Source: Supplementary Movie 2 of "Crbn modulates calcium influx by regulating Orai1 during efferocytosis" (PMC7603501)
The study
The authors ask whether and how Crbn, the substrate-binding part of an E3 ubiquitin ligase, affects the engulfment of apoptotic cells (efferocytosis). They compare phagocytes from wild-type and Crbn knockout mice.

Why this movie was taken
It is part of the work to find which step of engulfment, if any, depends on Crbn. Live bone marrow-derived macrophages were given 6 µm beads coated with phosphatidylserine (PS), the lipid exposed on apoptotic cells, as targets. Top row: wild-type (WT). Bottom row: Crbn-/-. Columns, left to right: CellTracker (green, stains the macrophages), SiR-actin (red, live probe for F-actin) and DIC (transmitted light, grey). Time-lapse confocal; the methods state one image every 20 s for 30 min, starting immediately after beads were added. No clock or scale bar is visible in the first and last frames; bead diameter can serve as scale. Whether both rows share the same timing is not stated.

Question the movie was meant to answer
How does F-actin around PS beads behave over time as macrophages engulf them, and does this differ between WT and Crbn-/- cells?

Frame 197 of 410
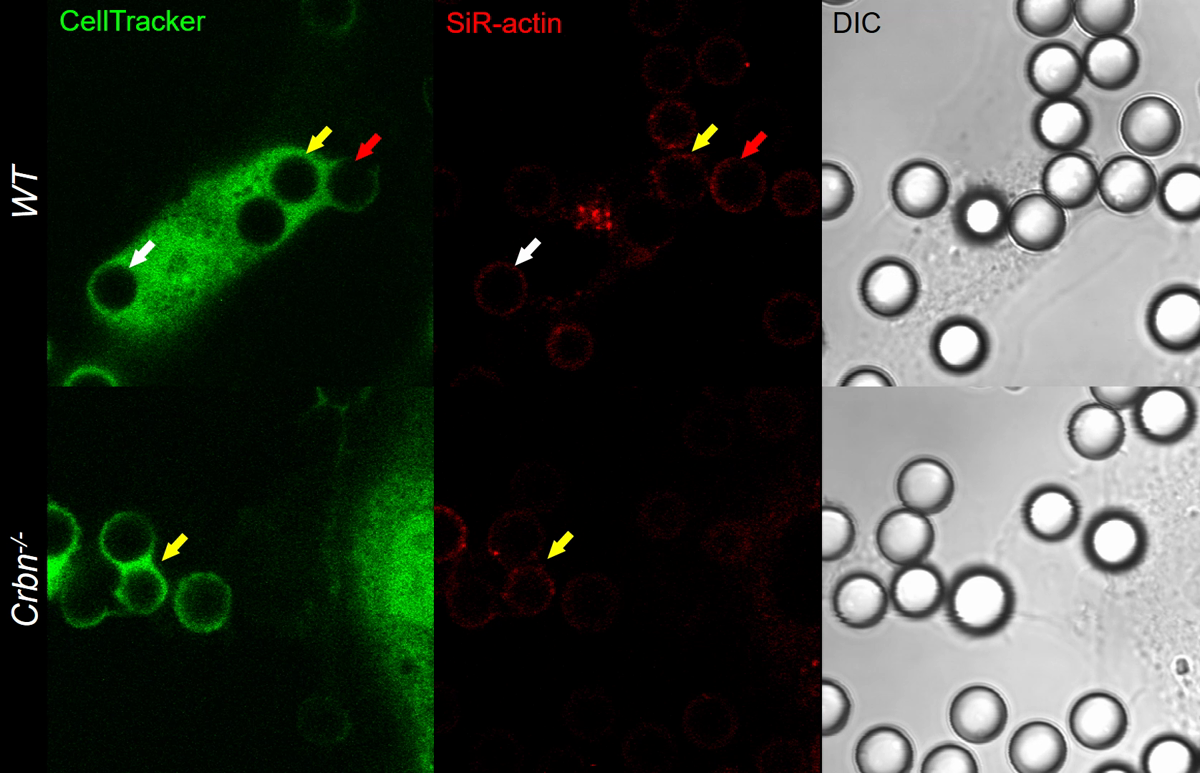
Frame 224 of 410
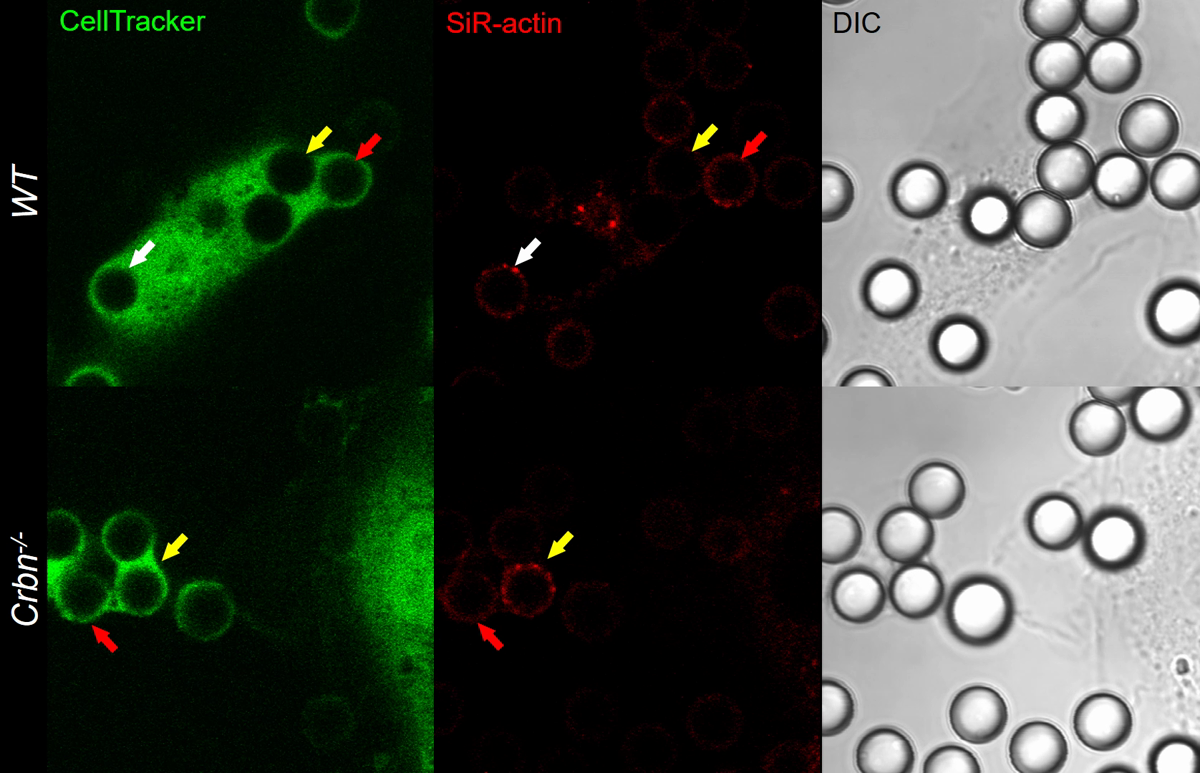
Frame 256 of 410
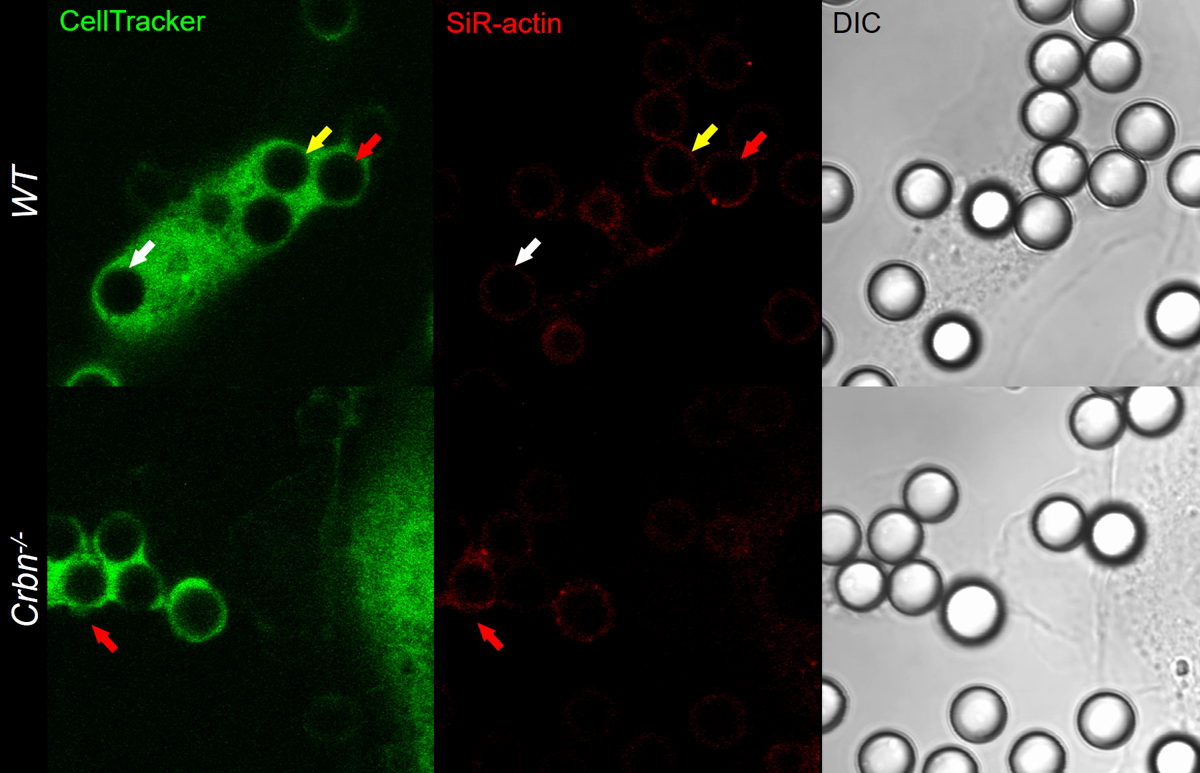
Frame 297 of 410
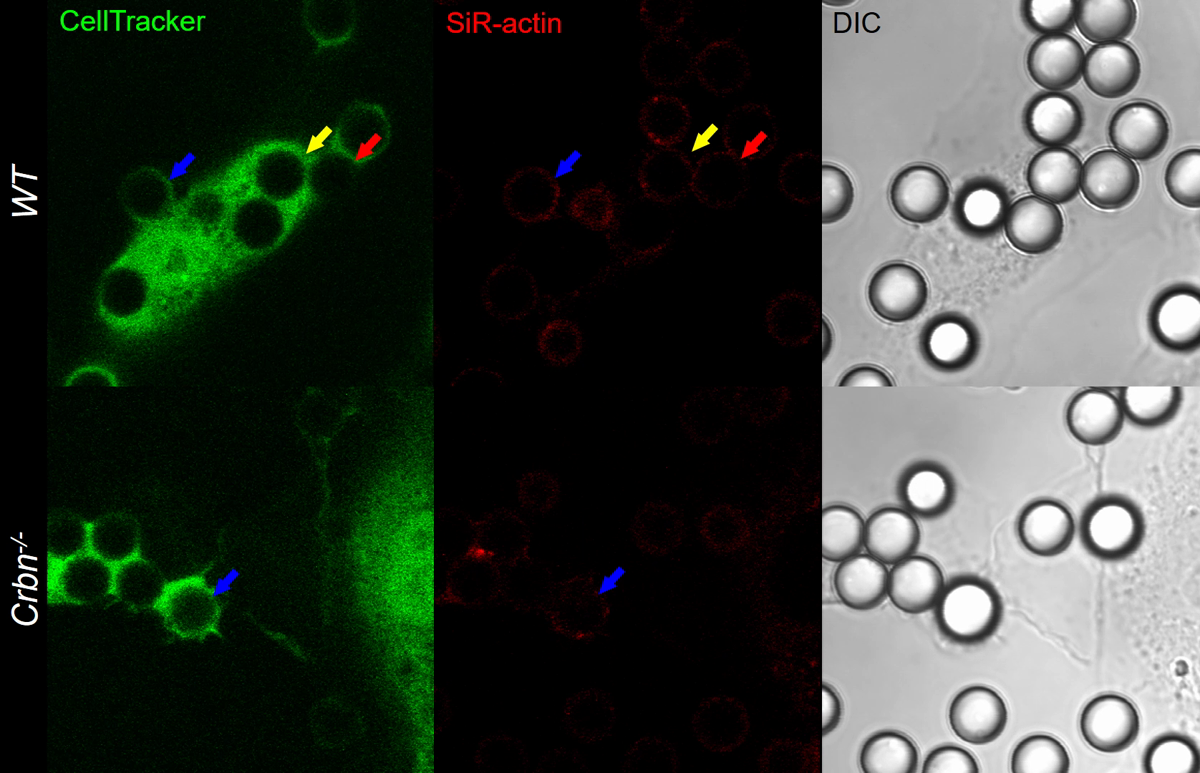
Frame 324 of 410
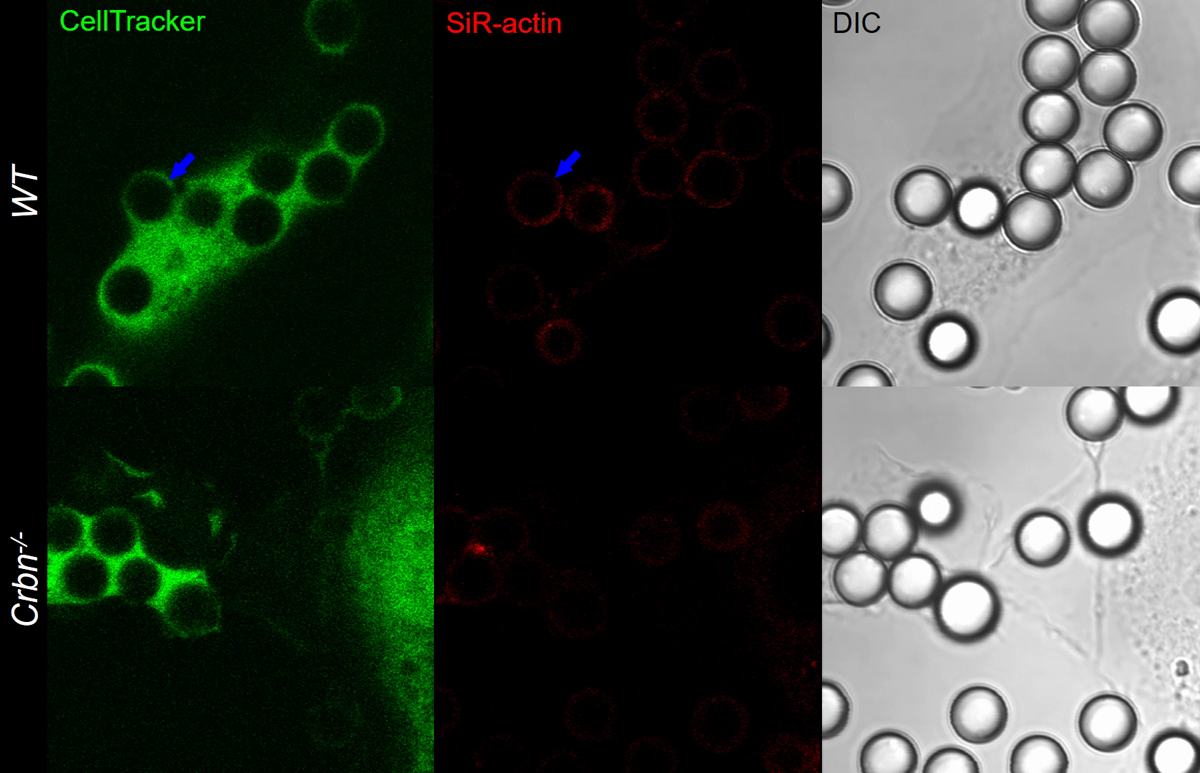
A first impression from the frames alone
Neighbouring targets seem to trade actin and cytoplasm in a seesaw. The third bead has strong actin and a thick rim at about 197-244 while the second bead's actin is low. The third then loses actin and later its rim (256-297) while the second flares into puncta (about 256-290). By 324 the third bead regains rim and actin as the second's rim thins. Inference: two contacts on one stretch of cortex may compete for actin regulators or membrane, making engulfment of linked targets alternate. Only about one and a half cycles are seen, and bead height shifts.

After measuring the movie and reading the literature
Two touching beads flare with actin in turn
In one pair of touching beads on one macrophage, the actin coat of one bead faded as the other brightened, but this happened once, the beads were also tilting through the optical slice, and separate beads on the same cells show opposed changes about as strong, so competition for actin is not shown.

What cannot be tested comes first. Competition between cups needs three-dimensional actin from many touching bead pairs. This paper has one live actin movie, in one optical plane, so the cause of the swap is open.

What is seen is one crossover in one pair. After removing repeated frames, the third bead's actin ring rises to 454 at frame 239 and falls to 125 by 284, while the second bead climbs from about 245 to 414 at 275. Over frames 224-300 they are strongly opposed (r = -0.79), and the cytoplasmic rims agree (r = -0.64). Over 197-324 the actin correlation is only -0.21, over the full track -0.04, and a phase-randomised null is not beaten. The third bead's return is partial.

Is the opposition special to neighbours? A stretch at least as opposed can be found in 6 of 7 touching covered pairs, but also in 9 of 17 separate ones, with equal median minima of -0.81. Full-track correlations are negative in 5 of 7 touching and 8 of 17 separate pairs; after detrending or height correction the touching medians are close to zero. Against my reading, over all beads, including uncovered ones, 9 of 11 touching pairs have such a stretch, against 18 of 92 separate pairs; in five of those nine, bead heights are opposed too. An earlier version of this test included false detections and is withdrawn.

Bead height matters in this pair. In transmitted light each bead takes on an out-of-focus look as its actin flares. This proxy is opposed between the two (r = -0.84 at 224-300) and follows the third bead's actin at 0.96 and the second's at 0.66. Adding the partner's actin to height explains only 3-5 further points of variance. Yet height is not a general explanation: it correlates positively with ring red in 14 of 22 beads and above 0.5 in six. At matched brightness the third bead reads 161-259 before contact and 369-453 in its flare, so real actin rises and falls.

I therefore favour ordinary actin episodes on beads taken up at different times, exaggerated by opposite tilting; whether cup forces cause the tilting is untested. In the three live movies without an actin channel, touching rims show no overall opposition.

The paper measures actin duration per bead; its Fig. 2c shows these two beads bright in turn at 16 and 20 minutes without comment, and Supplementary Fig. 7 holds only fixed totals. The nearest study opened, PMC13117700, reports one-at-a-time engulfment, 53 events in 11 cells, averaging 3.7 minutes apart. Taking turns is thus known; only alternation between touching PS targets would be new, and one pair does not show it.

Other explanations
1. Focus artefact alone with constant actin, about 10%. For: height correlations in this pair. Against: about twofold or larger actin changes at matched brightness, puncta, rim loss at steady brightness.
2. Local competition, or one-at-a-time allocation between neighbours, about 15%. For: the crossover; 5 of 7 touching covered pairs negative vs 8 of 17 separate (medians -0.16 vs 0.11); over all beads, covered or not, 9 of 11 touching vs 18 of 92 separate pairs have an opposed window at -0.79 or below; height-corrected residual -0.49 in the chosen window (nominal p = 0.007, autocorrelated). Against: detrended medians -0.02 vs 0.05 and height-corrected -0.03 vs 0.10 in covered pairs; heights are also opposed (r <= -0.4) in 5 of the 9 touching pairs with such a window; full-track residual for this pair -0.06.
3. Repeat actin flash on the second bead alone, about 10%. For: flares at 193 and 275 with puncta. Against: it moves in height at the second flare. Enclosure of the bead is not tested.
4. Bleaching or display drift: WT red falls late (5-6.7 to 2.6); it cannot create opposite changes in two touching beads but may weaken the late return.

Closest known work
PMC13117700 (opened; 2026, later than the movie): macrophages with about eight attached IgG beads engulf one at a time; 53 adjacent events in 11 cells, mean start difference 3.7 min, none under 0.25 min. With two needles, extension on the first is renewed when the second retracts. Same: targets served in turn, renewed extension, interval similar to the roughly 3 min lag here. Differs: opsonised targets, membrane outlines rather than F-actin, suppression mainly of the far side with neighbours favoured. Left as new: only a possible actin-level alternation between touching PS targets, in one pair, unproven.
PMC7744523 (opened): F-actin round phagosomes must disappear for lysosome fusion; cites Liebl and Griffiths 2009 on transient F-actin assembly by phagosomes. Differs: no paired beads.
PMC12273632 (opened): no match for flashes or simultaneous targets. PMC11596049 and PMC12111861: abstracts only. 'Actin flashes' on phagosomes are recalled from memory and were not found by search.

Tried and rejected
My first adjacency test (22 touching vs 129 separate pairs) is withdrawn: it included four false detections in gaps between beads (tracks 11, 12, 24, 25). The corrected test is a check. The label 'artefact' was also dropped, because actin changes at matched brightness. Repeated frames: removed. Arrows: masked; a second tracking gave r = -0.27 for the pair. Phase-randomised null: not beaten. Second bead's radius is noisy when its ring is dim and its radius vs actin r is only -0.23, against the geometric account for that bead. Cannot be run here: true height from z-stacks, a calibrated DIC height curve, a Rac or PIP3 sensor, live actin in a second movie.

